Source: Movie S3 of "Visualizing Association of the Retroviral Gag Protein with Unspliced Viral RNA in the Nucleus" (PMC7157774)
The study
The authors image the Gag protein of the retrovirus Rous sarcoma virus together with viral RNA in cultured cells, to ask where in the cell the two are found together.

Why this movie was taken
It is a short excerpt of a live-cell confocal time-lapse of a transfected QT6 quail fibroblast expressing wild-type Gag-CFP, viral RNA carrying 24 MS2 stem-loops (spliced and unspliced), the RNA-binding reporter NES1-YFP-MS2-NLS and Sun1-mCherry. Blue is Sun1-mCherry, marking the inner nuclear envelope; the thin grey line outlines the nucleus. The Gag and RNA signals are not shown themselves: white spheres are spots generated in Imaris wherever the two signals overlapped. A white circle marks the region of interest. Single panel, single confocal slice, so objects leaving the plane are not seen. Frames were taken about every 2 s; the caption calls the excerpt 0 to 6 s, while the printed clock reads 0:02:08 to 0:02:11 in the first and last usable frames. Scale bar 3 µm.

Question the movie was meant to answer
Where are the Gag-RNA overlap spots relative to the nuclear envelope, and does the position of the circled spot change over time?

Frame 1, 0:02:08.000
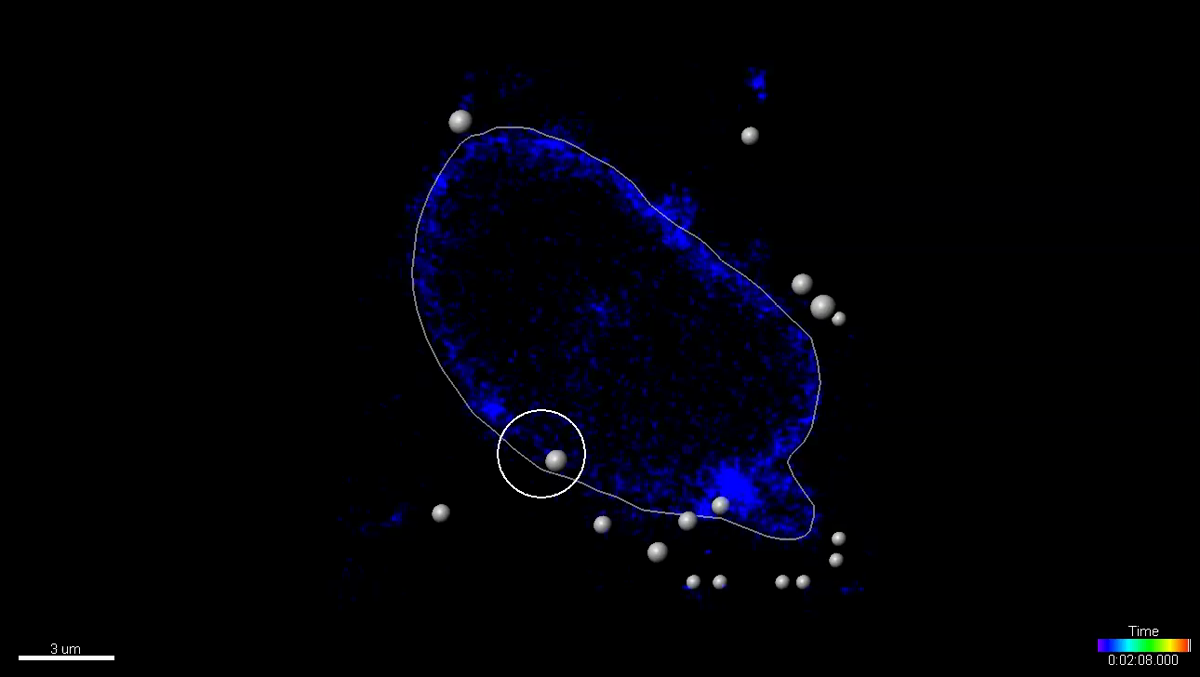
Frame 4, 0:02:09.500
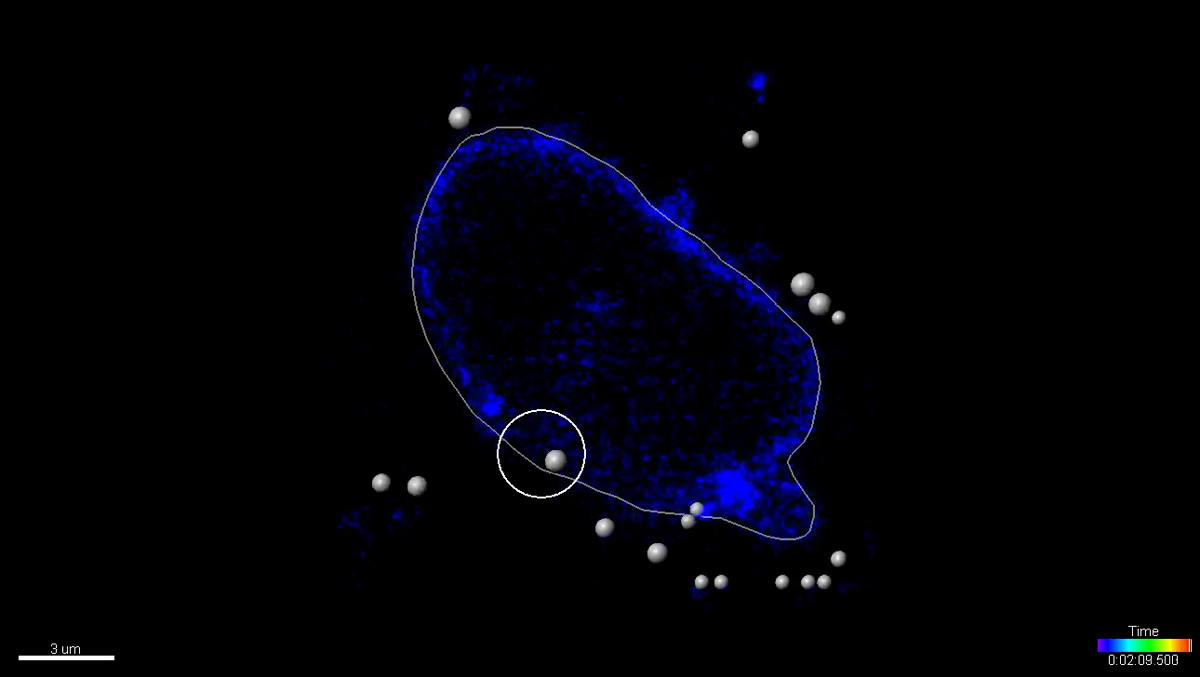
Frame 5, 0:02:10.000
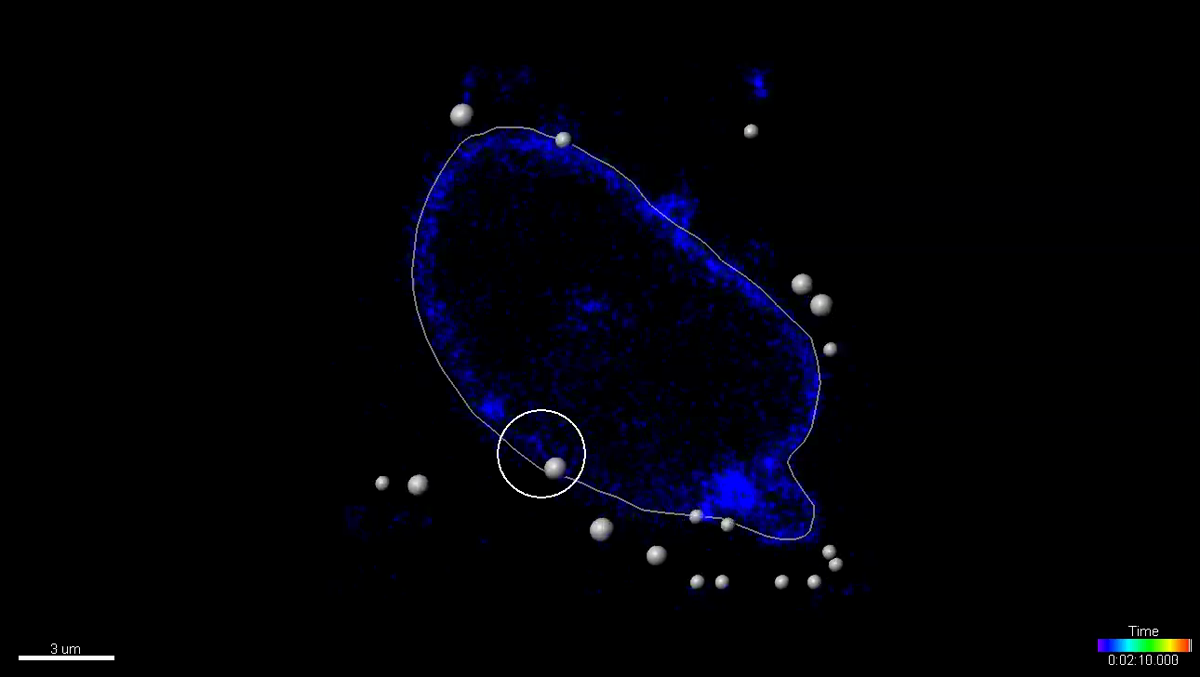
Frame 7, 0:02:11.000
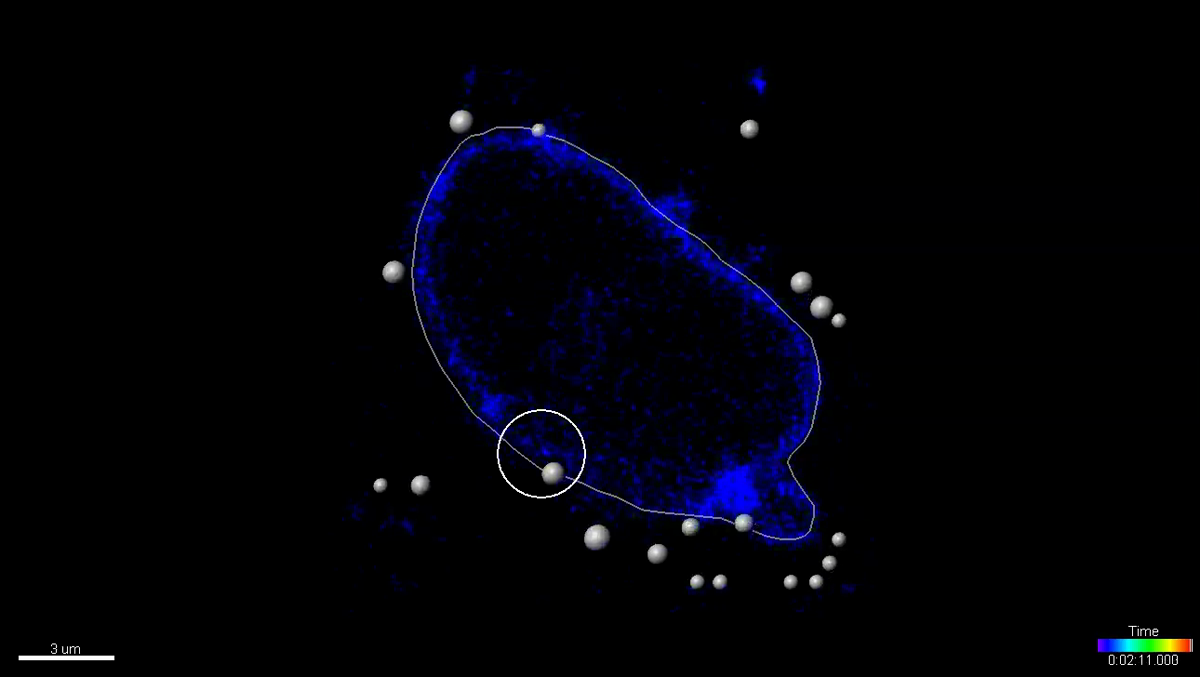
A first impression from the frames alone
A Gag-viral RNA complex holds at the inner rim, then shifts outward to the nuclear border with Gag and RNA still overlapping. Frames: the marker is about 0.4 µm inside the outline at the first two time points, then moves out about 0.25 µm and a further 0.15 to 0.2 µm, ending on the outline. The neighbouring Sun1 patches stay within about 0.1 µm, so whole-nucleus drift does not explain it. Established: Gag has import signals and a CRM1 export signal, and retroviral genome selection was long assumed to occur in the cytoplasm. Inference: Gag may bind viral RNA in the nucleus and accompany it to, and perhaps through, a pore. The hold-then-move pattern would suit docking. Random motion, an out-of-plane complex and an outline lying up to 0.5 µm outside the Sun1 peak all remain possible.

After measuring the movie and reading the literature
Virus protein-RNA spot moves off nuclear rim
In one cell, one spot holding both a retroviral protein and its RNA stays put for about two seconds and then moves about 0.4 micrometres outward, as the source paper already reports; but measured against the envelope marker it starts at the edge of the nucleus, so this clip alone cannot show that it came from inside.

What this clip cannot settle comes first: it has no pore marker, no volume imaging, no unselected tracks and no live export block, so it cannot test export, docking or CRM1.

Rous sarcoma virus Gag shuttles through the nucleus, and the question is whether it carries viral RNA out. The clip shows only computed overlap spots, so I checked the circled marker against Movie S1, the same excerpt with Gag and RNA visible.

The observation stands for 1 focus in 1 cell at 4 real time points. The marker lies 0.44, 0.43, 0.20 and 0.02 µm inside the drawn outline; raw Gag reads 0.40, 0.40, 0.15 and -0.02 µm and the RNA peak follows, though RNA contrast is low. The nucleus shifts at most 0.04 µm. The move is not exceptional: other markers step up to 0.29 µm and 1 of 7 moves 0.44 µm net. The 'hold' is one small step and does not show docking.

Where it starts is the weak point. The outline is not the envelope: near the spot Sun1 peaks about 0.55 µm inside it, deeper than the focus in all 1000 resamplings. Taken alone this would place the focus outside the Sun1 peak. A check around the nucleus tempers that: the Sun1-to-reporter offset differs between opposite sides in a way that fits a channel shift of about 0.15 µm, which would put the focus on the Sun1 peak. It starts at the envelope; which face is unresolved.

The outward trend recurs in 2 of 2 other excerpts, covering 2 of 2 cells, all selected by the authors. Each has a weakness. In the same cell 52 s later Gag reads 0.09, 0.10, -0.33 and -0.33 µm, against a redrawn outline and after an unseen gap. In the second cell the marker crosses only at the last point, while raw Gag stays inside the outline and the RNA cannot be tracked.

The paper reports this event: Fig 2B shows these time points and the text describes a focus inside the envelope at 2 s that moves through Sun1 into the cytoplasm. It leaves directionality and dwell time to future work. The same group's 2025 paper films another complex leaving the nucleus, moving to and fro along the edge first, and remains better evidence for export.

Verdict: confirmed and already published. Outward movement from the envelope is likely (0.9, one focus); passage from nucleus to cytoplasm in this clip is possible but unproven (0.35, inference). What is left is a caution: the drawn outline overstates how far inside this focus began.

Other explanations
1) Perinuclear cytoplasmic focus at the outer face, moving like other foci. For: Sun1 peak deeper than the focus in all resamplings; reporter still at cytoplasmic level there; other foci move up to 0.44 µm. Against: the likely channel shift of about 0.15 µm removes most of that depth difference; the Gag centre touches Sun1 signal at the first point. About 0.3.
2) Focus above or below a sloping envelope, projected onto the rim. For: single confocal slice. No test possible here. About 0.15.
3) Undirected to-and-fro motion of a focus at the rim. For: it ends at -0.02 µm at 6 s and reads +0.09 at 58 s, though the outline was redrawn and the 52 s between are unseen; an inward step in S7; the 2025 paper describes a vRNP moving to and fro along the nuclear edge before reaching the cytoplasm. Against: net outward in all three excerpts, but those were selected. About 0.2.
4) Spot-finder artefact: raw channels show the same move. Under 0.03.
5) Nuclear drift: at most 0.04 µm. Under 0.03.

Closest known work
PMC7157774 (opened, source): same focus, same reading. PMC12421996 (opened; same group, 2025): cites that crossing, then films one Gag-USvRNA complex leaving the nucleus in a stable cell line, moving to and fro along the edge, with Gag-RNA distance plotted; dominant-negative nucleoporins trap Gag in the nucleus. Differs in being longer, with unspliced RNA only and a different nuclear marker. PMC9537521 (opened): cellular mRNA leaves pores predominantly 5'-first; different RNA. PMC7696413 and PMC4159864 (abstract openings only): HIV-1 Gag at transcription sites; super-resolution mRNA export. Left as new: only a measured caution about where the outline lies relative to Sun1 in this clip.

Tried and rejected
Frame duplication as the cause of the hold: rejected; frames 1 and 4 are separate acquisitions. Drift: rejected. Spot-finder jump: rejected. The two-second hold as evidence of docking: rejected; it is one 0.02 µm step, and other markers show steps of 0.01-0.04 µm. My own stronger claim that the focus starts on the cytoplasmic flank of Sun1: narrowed to 'at the envelope' after the registration check. Discarded measurements: outline fits pulled onto the marker and a normal profile contaminated by the drawn circle. A check gave no output and was rerun as a check. Clock: clips start at 2:08 and 2:37, 29 clock units against 58 s in captions, so one unit is about 2 s real time.

